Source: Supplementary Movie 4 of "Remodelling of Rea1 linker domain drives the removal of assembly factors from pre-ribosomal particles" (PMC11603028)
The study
Rea1 is a very large yeast AAA+ protein that removes assembly factors from precursors of the large ribosomal subunit. It has a ring of six ATPase domains from which a long linker emerges. The authors study the linker's conformations by electron microscopy and test its function in yeast and with purified protein.

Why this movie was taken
It is one of three example movies (3 to 5) from an in-vitro microtubule assay using purified proteins, not cells. A modified yeast Rea1, lacking an auto-inhibitory insert, most of the D/E-rich region and the MIDAS domain, is anchored to a cover slide by anti-GFP antibodies through GFP in its AAA5 domain. The dynein microtubule-binding domain is attached to the linker top. Taxol-stabilised porcine microtubules, labelled with TMR (bright rods, greyscale), are added, with ATP in this condition. TIRF microscopy, single panel, 16 frames. The methods give one frame per 15 s for the assay; no clock or scale bar is printed.

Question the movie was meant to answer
How do the microtubules behave over time on a surface carrying this Rea1 construct?

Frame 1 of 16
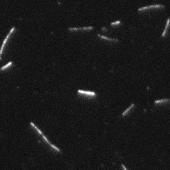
In yeast, Rea1 uses ATP hydrolysis in its six-domain AAA+ ring to pull assembly factors off pre-60S ribosomal particles. Other work indicates that the linker rising from the ring changes conformation; whether that movement can deliver force is what this assay probes. Here the ring is held to the glass through GFP in AAA5, and the linker top carries dynein's microtubule-binding domain, so a microtubule replaces the natural substrate as a long, visible load. If linkers swing productively against their anchored rings, microtubules should glide; if they only bind, microtubules should stay put or jiggle. Taxol suppresses tubulin growth and shrinkage, so displacement should not be confused with polymer dynamics.

About a dozen microtubules already lie within the shallow TIRF layer, separate and in mixed orientations, as expected if they landed at random. Their sharp outlines suggest tethering, probably through the binding domains, though nonspecific sticking is possible. Several are gently curved, and some fade toward one end, perhaps where an unbound tip rises out of the evanescent field. The short, very bright central rod may be a bundle or simply sit closer to the glass. The motor molecules are not visible, and one frame cannot reveal movement, so activity remains open.

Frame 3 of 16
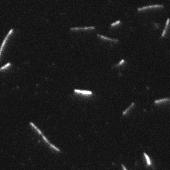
Some surface-held microtubules now slide lengthwise, the first sign that linkers may be moving their load, although thermal diffusion along weak bonds could also do this. Over about 30 s, the bright central microtubule advances along its own axis by roughly a fifth of its length, mostly in the first 15 s. A fainter microtubule above it shifts the opposite way, also early, whereas the long curved microtubule at the field's edge and its short neighbour slip only in the second interval. These opposed, staggered shifts, alongside filaments that barely move, rule out stage drift. Opposite directions would suit a polar motor pulling randomly oriented microtubules, but polarity is unmarked, so persistence must decide.

Most others stay in place or waver slightly, perhaps because they meet few active motors or are stuck nonspecifically. A bright short microtubule lands near the lower edge and then holds still; another appears above the centre with a blurred tail, probably still settling. The surface therefore continues to capture filaments from solution.

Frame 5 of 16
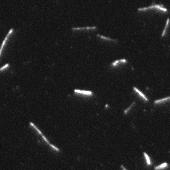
The surface is mainly exchanging microtubules with solution here, and sustained gliding is not evident. The bright central microtubule, the clearest mover earlier, stays put for the full 30 s, so its advance was brief: an intermittent pull, or a diffusive slip that became pinned. A few others still creep lengthwise. The faint filament above it shifts by about 7% of its length and the short oblique one to its lower right by about a tenth, both in the first 15 s, while the short filament at the field's edge slips later. Such small steps fit either a few active linkers or weak, reversible binding.

The microtubule that was settling above the centre is now held as a curve, and others land at mid-right and near the bottom. A short one in the upper field holds still, then disappears within 15 s, probably by detaching. The upper-right microtubule appears longer and brighter, but its opposite end stays fixed. With taxol present, its raised tip probably settled, or a second filament joined it.

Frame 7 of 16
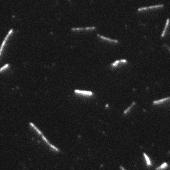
Reversible capture dominates this interval, and linker-driven transport still isn't evident. The bright oblique microtubule at mid-right holds its place for 15 s, then is gone by the next frame without first sliding away, so all its attachments probably let go. Detachment is more likely than depolymerisation in taxol. The upper-right microtubule loses its bright, bent outer part within the first 15 s, leaving a straight, dim filament. This favours a second microtubule that had joined it and then left, over the raised tip suggested earlier.

Other filaments seem to be held at only a few points. The dim oblique microtubule pivots about its lower end, its free tip swinging and blurring before it returns sharp, while the faint filament above the curved one gains a crisp far end, as if that tip had settled onto the glass. The microtubule at the right edge slips slightly lengthwise, mainly early, but the central one remains pinned. With ATP present, weak or sparse binding explains this at least as well as coordinated power strokes.

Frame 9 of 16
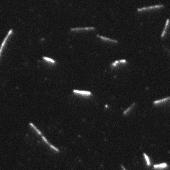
Binding and release still outweigh transport on this Rea1-coated surface. The short microtubule at the left edge is gone within 15 s, and a bright short one lands in the open area beside it in the next 15 s. It could be a new arrival or the same filament recaptured, but either way it probably came through solution, since it lies several of its own lengths away.

Some attached filaments are held loosely. The bright microtubule at the lower right swings about its right end early on, then lies still, as expected if its free end found new attachments. The short oblique one's free end dims and tilts again for one frame, then returns, and the filament reaching in at mid-right slips inward and back. Such reversals suit thermal motion on sparse tethers. By contrast, the long left-edge filament keeps the same bow throughout, so its hold is firmer, probably at several points.

The central microtubule slips lengthwise by about a tenth of its length in the first 15 s, more than its neighbours' small common shift, then stops. The slip is in the same direction as its first advance, which a polar pull would predict, though one more thermal slip could do the same.

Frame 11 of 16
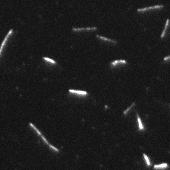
The central microtubule makes its largest lengthwise step so far, so the surface can still let a captured filament travel. Within 15 s it shifts along its axis by more than a quarter of its length, then stalls. The step is in the same direction as its two earlier advances, and the pauses between them undo little, which begins to look like slow, interrupted progress. The faint filament above it slides the opposite way by under a tenth of its length, also early, so drift cannot explain both. Brief pulls by a few linkers on differently oriented microtubules could produce this, but thermal slips between rebinding events remain possible. The stall argues against continuous transport.

In the second 15 s exchange resumes. The microtubules at the mid-right edge and at the bottom edge disappear, while a bright one lands beside the short oblique filament and another appears at the right edge. The bright arrival has a tapering, dim end, probably not yet bound down. The long left-edge filament stays in place with its bow unchanged, and most others also hold position.

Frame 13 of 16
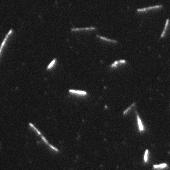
Two short microtubules now swivel while staying attached, which suggests each is held at one or very few points. The recently captured one left of centre turns only slightly at first, then swings to nearly perpendicular to its old axis within 15 s. It does not turn about its middle: its successive axes cross at one spot nearer one end, and its centre is carried round by about a quarter of its length. In the first 15 s it also seems to slide through that spot by roughly a sixth of its length. The short one near the lower edge rotates one way, then swings back past its starting angle without clear travel. Thermal motion about a flexible tether, probably a single Rea1 linker or a small cluster, explains the turning. The small slide could be a linker pull or a thermal slip; one step cannot tell.

The central microtubule holds its position after its latest step, and most others shift only slightly. The right-edge arrival has gone within 15 s, by release or by leaving the view. The tapering microtubule first lengthens a little as its dim tail swings away from the short oblique filament, then swings back and the far tail fades, so this end is still loose.

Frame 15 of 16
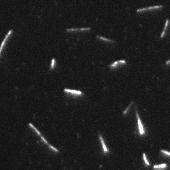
The central microtubule travels more persistently than before: it creeps along its axis in two successive 15 s intervals, about a quarter of its length in total, and again in the direction of all its earlier advances. Its pauses are therefore stops along a one-way path, as intermittent pulling of a polar filament would give. The faint filament above it holds still, then slides by a fifth of its length, this time the same way as the central one. It had crept the other way before, so it has reversed. A polar motor should not reverse a given microtubule, so the faint filament's motion favours diffusion along weak bonds, while the central one's still allows active pulls. Stationary neighbours rule out drift.

The tapering microtubule swings its tail about its bright end, the tip probably touching the glass briefly, then swings back as the bright end slips lengthwise away from the tail. The two swivelling short filaments keep turning, the left one early and the lower one late, consistent with few, flexible tethers.

In the second interval three microtubules appear, one below centre and two at the right edge. The first has a dim end, probably still unbound.

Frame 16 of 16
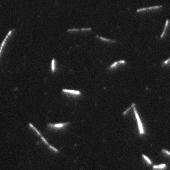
Binding and release still dominate in the last 15 s. The recent arrival below the centre lets go, and a bright microtubule lands nearer the long oblique filament, possibly the same one recaptured. Its sharp middle and two faint ends suggest that it is held near mid-length while both arms still wave above the glass. The tapering microtubule swings its tail across to meet the short oblique filament and now shows along its full length, so its loose end has probably settled. The short filament near the lower edge keeps swivelling.

The central microtubule slips by about a tenth of its length, still the same way as before, while the faint one above shifts slightly the opposite way, so their shared direction did not last.

Over nearly four minutes with ATP, the central microtubule has covered about four-fifths of its length in one-way bursts, after allowing for a slight shared drift, whereas the faint one ends almost where it began. No microtubule glides continuously, and most are captured, held and released. Intermittent linker pulling fits the central one; because it is a single filament among many, only comparison with other conditions could separate this from thermal slipping.

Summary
Rea1 normally uses its ATP-driven AAA+ ring to strip assembly factors from pre-60S particles. Here the ring is anchored to glass, and the linker top carries dynein's microtubule-binding domain, so linker movement could shift a microtubule. At 15 s per frame, the movie covers 225 s. From the start the surface holds about a dozen microtubules, and it keeps exchanging them with solution: new ones bind from 15 to 60 s, at 120 and 150 s and again at 210–225 s, while others leave between 60 and 150 s. Most of the filaments that stay barely move. Two short ones swivel from about 165 s onward, and a tapering microtubule seems to settle its loose end by 225 s.

The central microtubule differs. It moves along its axis in bursts separated by pauses, always the same way, covering about four-fifths of its length after a slight shared drift is removed. Its largest backward shift is about a twentieth of its length. The faint filament above it wanders both ways and ends almost where it began.

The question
The movie answers this partly. On this Rea1 surface with ATP, microtubules bind reversibly, and most are held, slip a little or swivel. One, the central microtubule, makes slow, intermittent progress in one direction, mostly between frames 1–3, 7–8, 9–10 and 13–16. Nearly stationary neighbours exclude drift. This is compatible with linker-driven pulling, and the authors label this movie a gliding event. Their first example (Movie 3) looks alike: one short microtubule creeps one way with pauses while nearly all its neighbours stay put. In their dynein-2 control (Movie 7) most microtubules leave their starting place within 15 frames, so transport on Rea1 is far rarer, although that movie's frame interval is not stated here. It isn't proof: a filament picked out as the best mover can drift one way by chance. None of the movies compared is a no-ATP or linker-defective control, and one is needed. A dynein-like stroke was not taken for granted: the linker has been described as involved in force generation [PMC6286127], yet a 2019 review judged that Rea1 did not appear to use one [PMC6920918].

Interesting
1. The central microtubule moves in one-way bursts, while most others stay put. It may have met a cluster of active linkers, with pauses caused by inactive Rea1 acting as brakes. Confidence is low to moderate. Polarity-marked microtubules, faster imaging, varied Rea1 density and ATP-free or hydrolysis-deficient controls would test this.

2. Two short microtubules swivel while remaining attached (frames 11–16). The left one turns about a spot nearer one end that stays fixed to the glass, and seems to slide through it slightly (frames 11–12). A single or few flexible Rea1 tethers could explain this. Confidence is moderate for few attachments, low for a single molecule. Counting GFP bleaching steps under the pivot, while diluting Rea1, would test it.

3. The short microtubule above the centre stays bent from frame 4 to frame 16. Because microtubules are stiff, closely spaced attachments may be holding it under strain, or it may have a lattice defect or be two joined pieces; the dim break at its bend, present throughout, favours the last two. Confidence is low. Electron microscopy, or watching whether it straightens on release, would distinguish them.

